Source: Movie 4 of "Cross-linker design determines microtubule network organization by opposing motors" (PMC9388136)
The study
The authors mix purified proteins, without cells, to test how two human mitotic motors that cross-link microtubules organise them, alone or together. KIF11 (kinesin-5) walks to microtubule plus ends and has motor domains at both ends of the molecule. HSET (kinesin-14) walks to minus ends and has motor domains at one end and diffusible microtubule-binding tails at the other.

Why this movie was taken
It is part of a series adding increasing HSET to a fixed, low amount of KIF11. All four panels contain 15 µM pig brain tubulin and 5 nM KIF11-mGFP, with mCherry-HSET at 0 nM (top left), 5 nM (top right), 10 nM (bottom left) or 40 nM (bottom right). Microtubules nucleate in solution with docetaxel at 33 °C. Grey signal is most likely the fluorescent (CF640R) tubulin; the channel is not stated. Spinning-disk confocal, chamber midplane, one image per minute; printed clock 0 to 60 min. Imaging began 3 to 4 min after warming. Scale bars 150 µm.

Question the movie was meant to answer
How does the amount of HSET affect whether, when and how the microtubules become organised and move over an hour?

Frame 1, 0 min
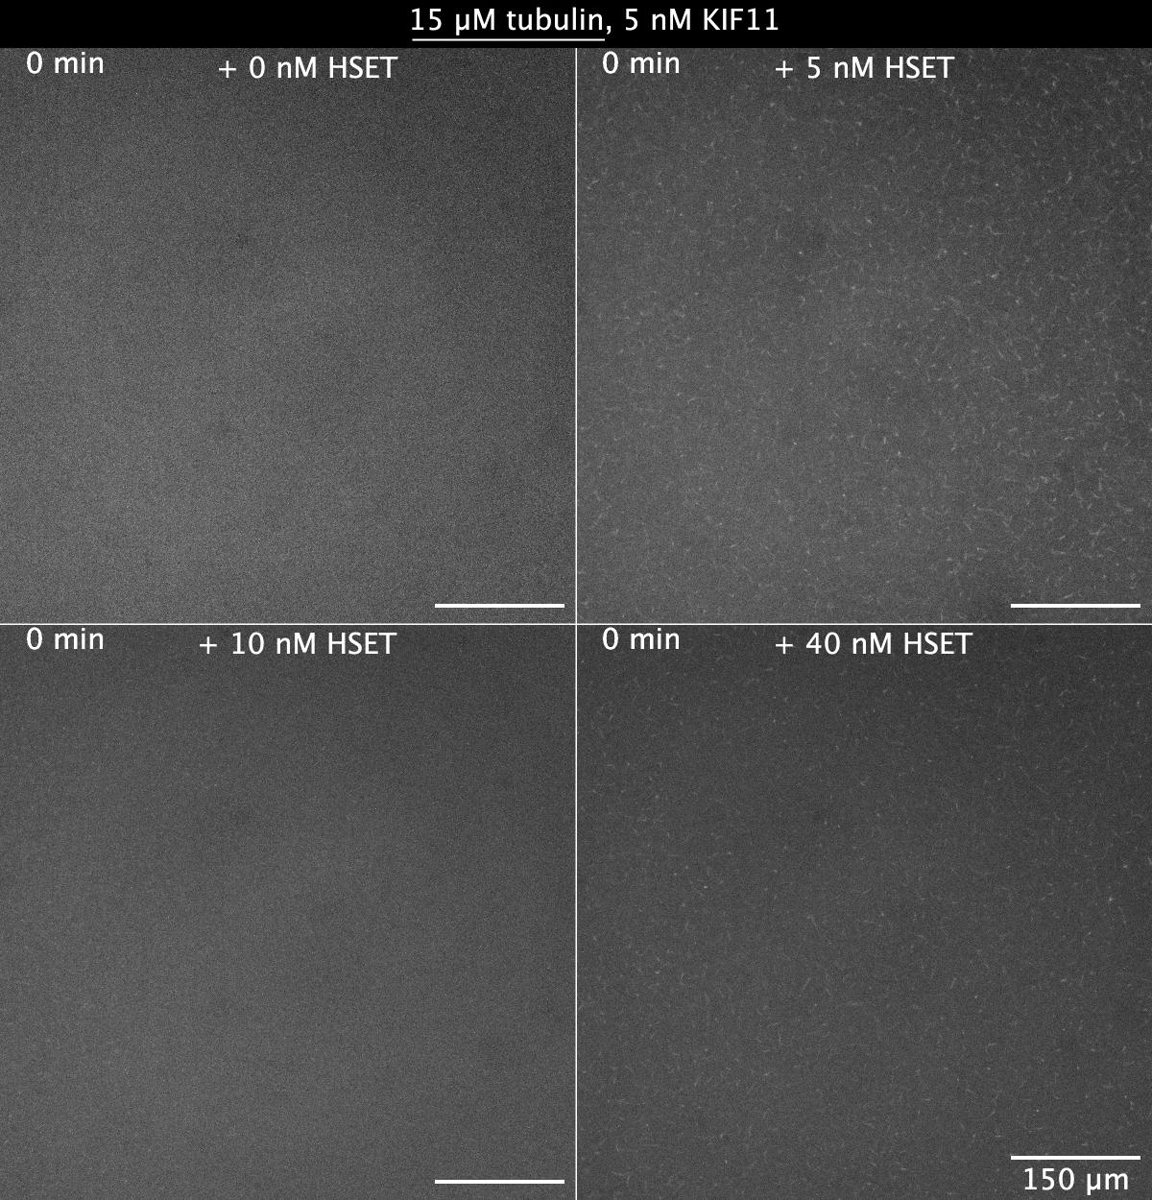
Tubulin here is polymerising into microtubules, which docetaxel nucleates and stabilises throughout the solution, while two opposing motors compete to cross-link them. KIF11 binds two microtubules and walks to both plus ends, so it slides antiparallel pairs apart; HSET anchors its diffusible tails on one microtubule and steps along another toward the minus end. In other work, such motors alone can gather filament ends into asters, and mixtures can yield bundles, poles or extending networks, depending on the balance of motors and on how fast microtubules grow. With KIF11 held at a sparse 5 nM, the HSET series asks whether added minus-end motor supplies missing cross-linking, opposes KIF11's sliding, or takes over.

The system is at its earliest stage, with no large-scale order. Without HSET and at 10 nM, tubulin looks almost uniform, so any microtubules are too short, sparse or unbundled to resolve. At 5 nM, and more faintly at 40 nM, short, randomly oriented streaks are already scattered about, probably small bundles rather than single microtubules. Because this early order does not follow HSET dose, and imaging began 3 to 4 min after warming, small differences in start time or nucleation could explain it; motor action cannot yet be separated from assembly.

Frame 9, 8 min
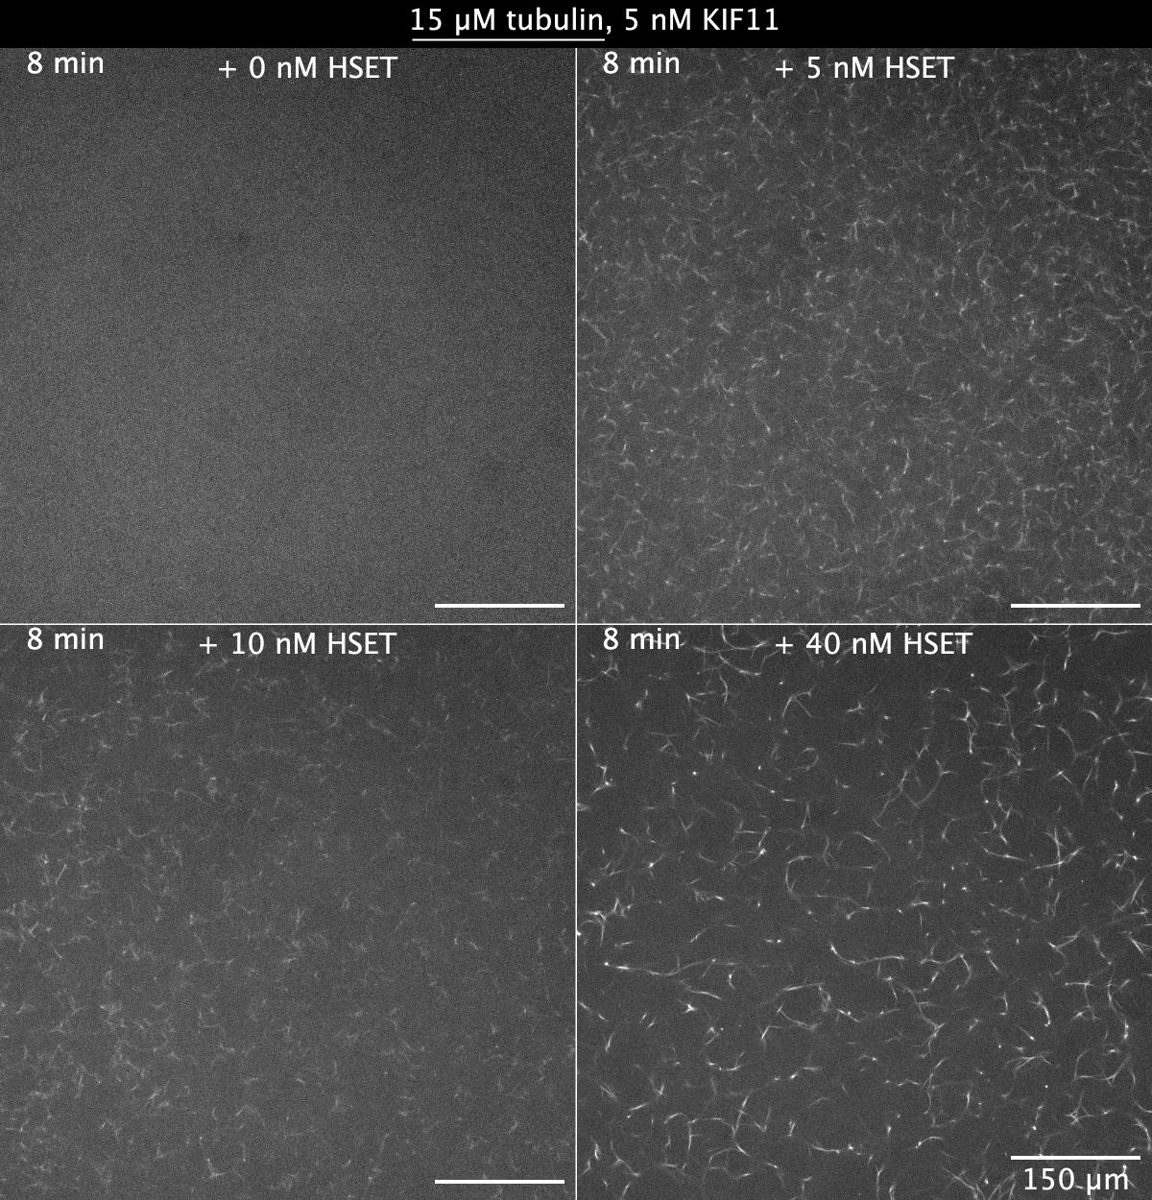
HSET is now supplying cross-linking that 5 nM KIF11 cannot provide alone: microtubules bundle visibly in all three mixtures with HSET, while the KIF11-only sample remains featureless. Microtubules probably form there too, but stay too dispersed to resolve, although slower nucleation is not excluded.

At 40 nM HSET, the faint scattered streaks brighten and lengthen steadily from about 3 min, becoming fewer, curved and sometimes branched bundles tens of micrometres long, with dark gaps between them. Growth alone would not thin their number, so neighbouring bundles are probably being captured and zipped together. Compact bright spots at some tips and junctions may be early gathering of minus ends by HSET, but polarity is unlabelled.

At 5 nM, bundles stay short and form a dense mesh; at 10 nM, dim bundles emerge only from about 3–4 min. Onset therefore still does not follow dose, but coarsening is clearly strongest at 40 nM. No sample yet contracts or stretches detectably. At 40 nM, however, the still separate bundles all drift the same way at roughly 6–10 µm per minute from the start. Such uniform motion of unlinked bundles is probably solution flow or stage drift rather than motor work, so flow must be kept in mind for any later movement.

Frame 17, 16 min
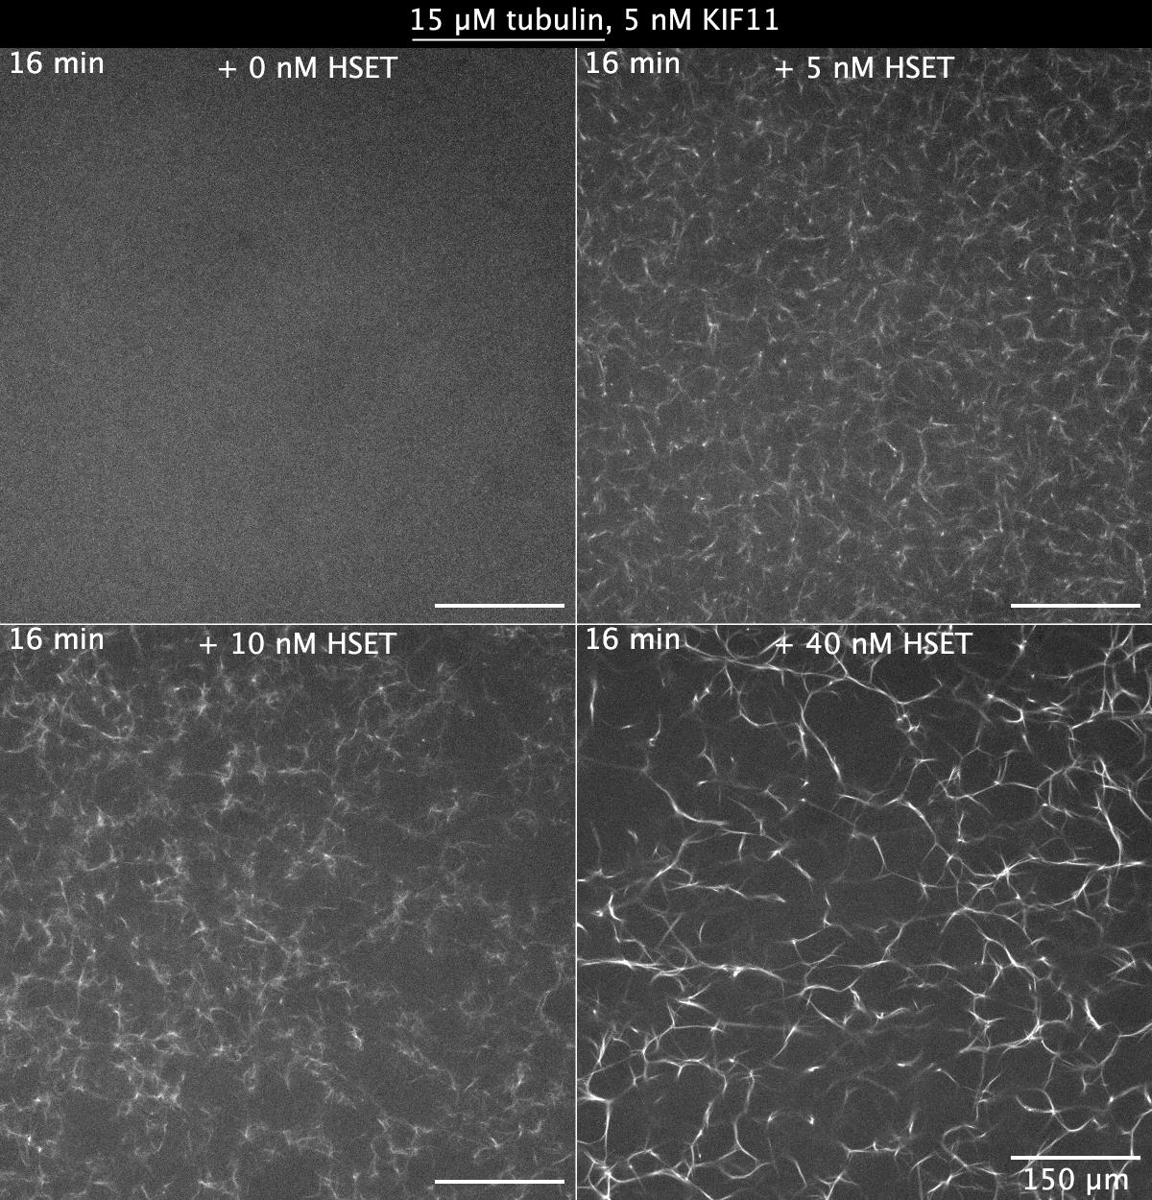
At 40 nM HSET, cross-linking joins separate microtubule bundles into an almost continuous network while the whole field has already begun to stretch. Bundles first lengthen and brighten near where they formed, then join widely by about 15 min, enclosing open meshes tens of micrometres wide. Microtubule growth, capture by HSET tails and motor sliding probably all help bundles bridge the gaps. Several bundles meet at bright junctions, which may be minus-end gatherings, though overlapping bundles would look similar.

From about 9–10 min, bundles across hundreds of micrometres move apart along one axis, at 1–2% per minute at first and about 2.6% by 15 min, with almost no change along the perpendicular axis. This begins while many bundles still look separate. Either thin links too faint to resolve already transmit force, with sliding or pulling outside the field as the drive, or a stretching flow carries the bundles.

At 10 nM, the faint bundles thicken into wispy, loosely linked clusters separated by emptier zones, now coarser than the fine mesh at 5 nM, which has lengthened only slightly. The extent of organisation therefore now follows HSET dose, even though onset did not. KIF11 alone still produces no resolvable order, making a brief delay in nucleation a less likely explanation.

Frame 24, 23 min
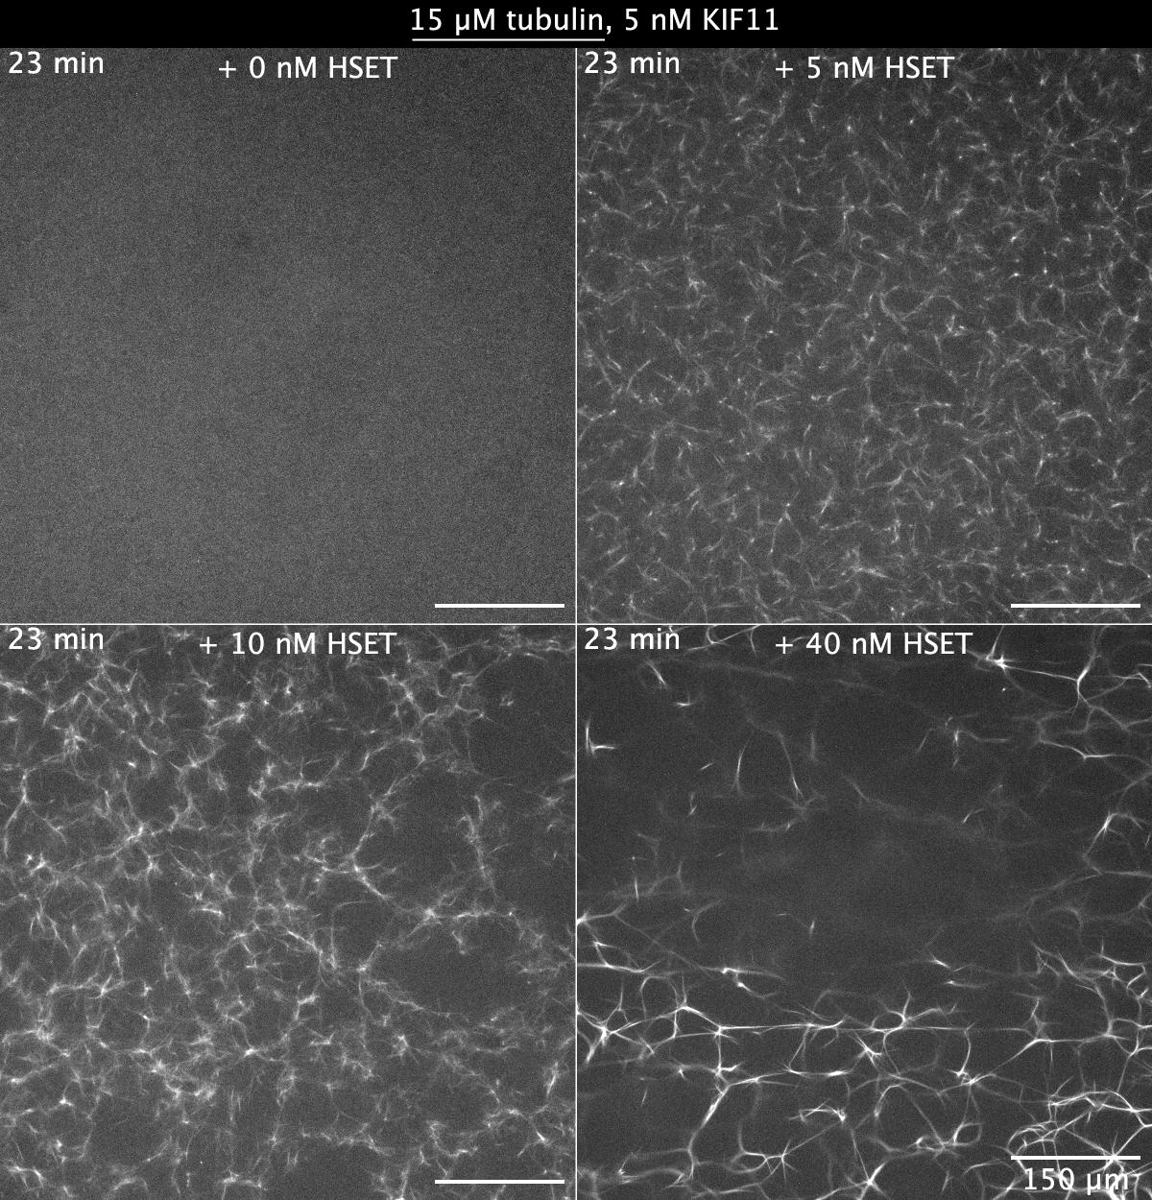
At 40 nM HSET, the connected microtubule network keeps stretching along one axis, almost uniformly and slightly faster, from about 2.6% to 3% per minute, while narrowing by only about 0.5% per minute across it. A void opens at the same time: bundles there thin out from about 17 min, most are gone by 21, and the gap reaches hundreds of micrometres. They blur and dim more than they travel sideways, so many have probably left the midplane as the network buckles or thins in depth, which would also make room for stretch without narrowing; depolymerisation is unlikely with docetaxel. In the dense network beside the void, bundles straighten between bright junctions with radiating arms, suggesting tension between HSET-gathered minus ends, though plus-end gathering by KIF11 or a stretching flow cannot be excluded.

At 10 nM, the wispy clusters join into a brighter, branched network with widening gaps, a delayed, weaker version of the 40 nM connectivity. It drifts about 40 µm as one body but does not stretch. At 5 nM, bundles lengthen slightly while the mesh also drifts; KIF11 alone remains featureless. Connection alone at 10 nM therefore does not bring on the extension seen at 40 nM.

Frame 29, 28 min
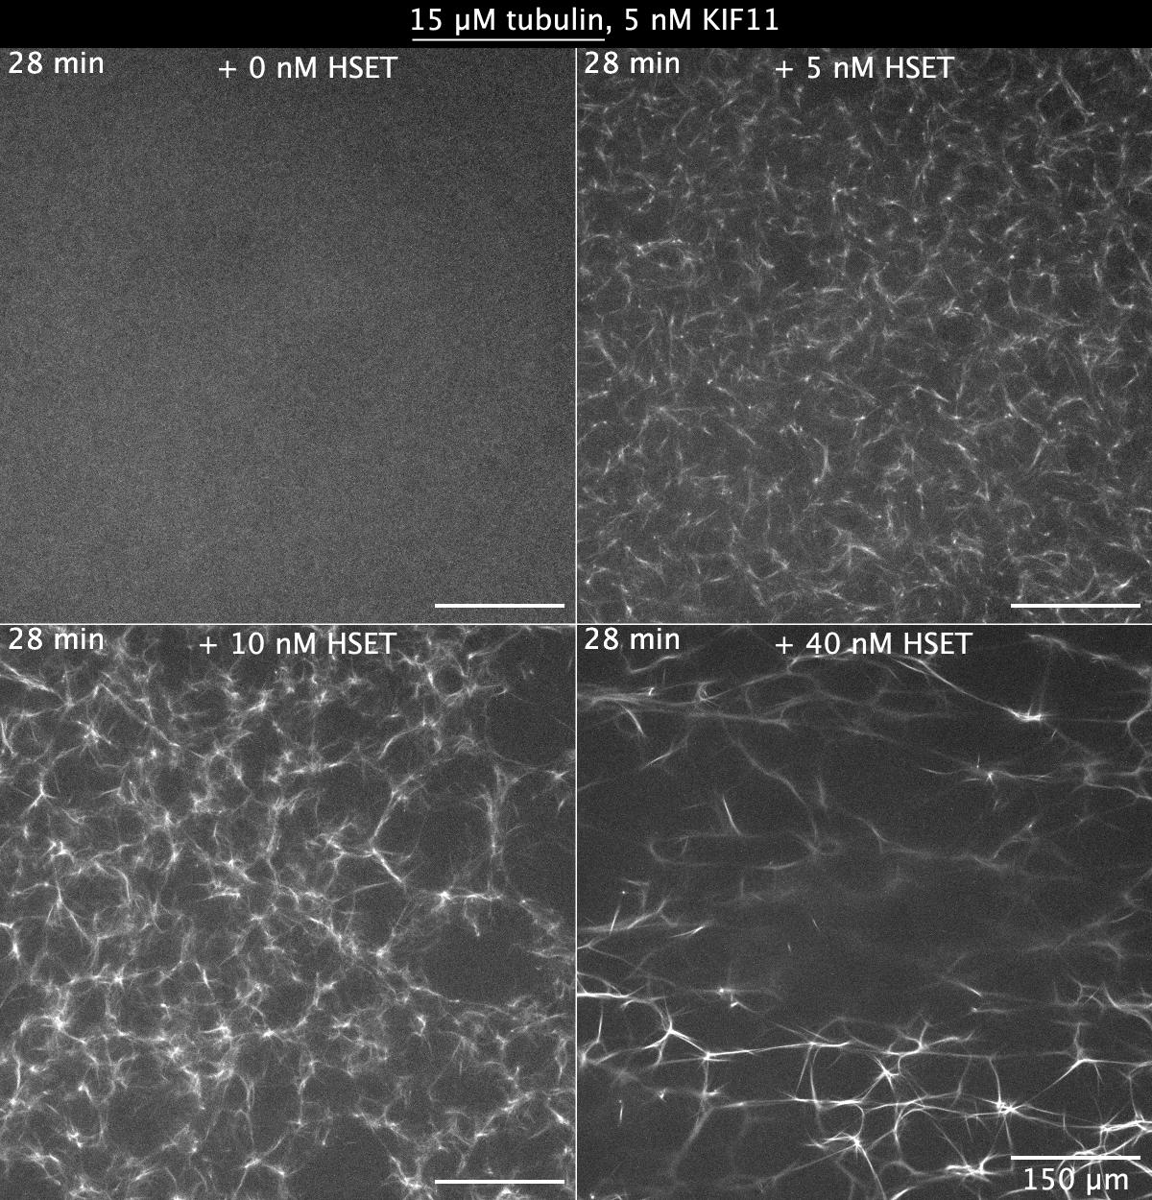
At 40 nM HSET, the two sides of the microtubule network now approach each other across the void while extension continues at about 3.0–3.3% per minute. A bright aster-like junction across the void from the dense network travels about 70 µm in 5 min, speeding up and trailing a straightened bundle. The dense network shifts the same way more slowly, so the gap narrows as several junctions separate along the other axis. Narrowing rises from under 1% to about 2% per minute over the field, but the dense network itself hardly narrows. Bundles increasingly align along the stretching axis. Long, aligned bundles also appear beyond the void, most clearly at 26–27 min, and faint ones appear within it. This supports movement through the focal plane and argues against depolymerisation. HSET-driven contraction could pull junctions together, while antiparallel sliding by either motor could extend bundles; solution flow could also contribute.

At 10 nM, the network brightens into clearer nodes and meshes, but everything shifts together by about 28 µm with spacings nearly kept, so this is shared drift, not tension. At 5 nM, bundles remain short in a fine, drifting mesh, and KIF11 alone remains featureless. Large-scale deformation thus stays confined to 40 nM.

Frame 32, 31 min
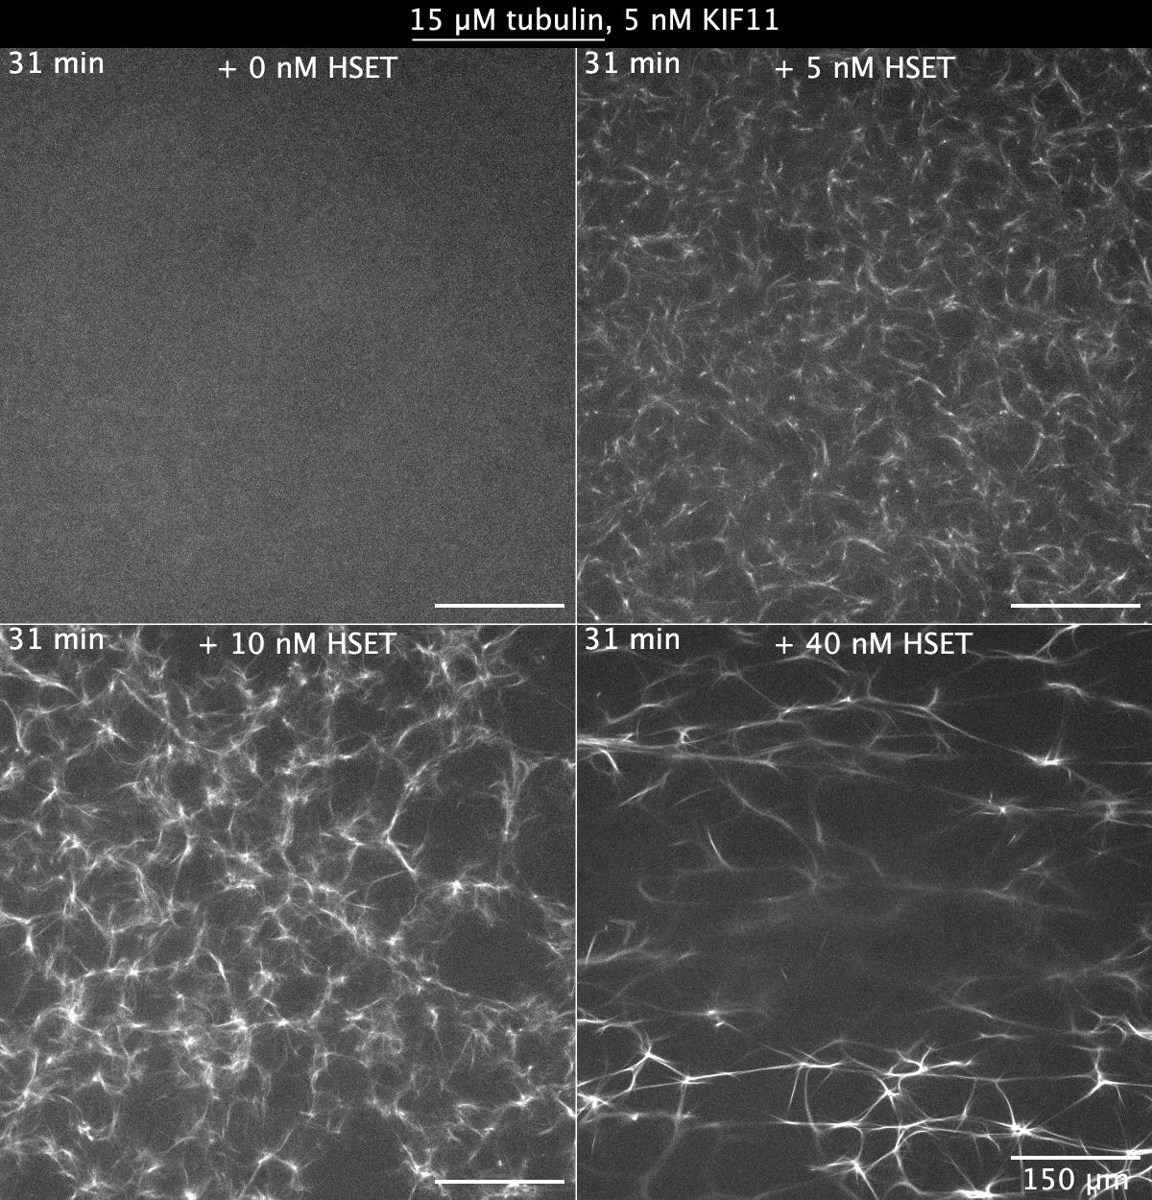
At 40 nM HSET, the microtubule network keeps stretching along one axis at a steady pace of about 3.3% per minute, while the void and the bundles beyond it are compressed along the perpendicular one. The bright aster-like junction beyond the void travels roughly 50 µm in 3 min toward the dense network, faint bundles in the void about 40 µm, and the dense network itself about 25–30 µm. This graded motion suggests bundles are coupled across the void. The shared component could be flow or whole-network drift, but drift alone would not narrow the distance.

Meanwhile, dense-network junctions nearly 500 µm apart separate by about 50 µm, their linking bundles remaining straight, yet the dense network itself narrows by less than 1% per minute. Squeezing within the plane therefore cannot explain its stretch. Antiparallel sliding, with HSET adding cross-links to sparse KIF11, could drive this extension, as could pulling from outside the field, thinning in depth or a stretching flow. Many small sliding events, added along the network, would let distant junctions separate faster than individual motors step.

At 10 nM, nodes brighten and all move the same way by 16–21 µm with the meshes keeping their shape, so this is drift rather than strain. The 5 nM mesh and KIF11-only sample scarcely change.

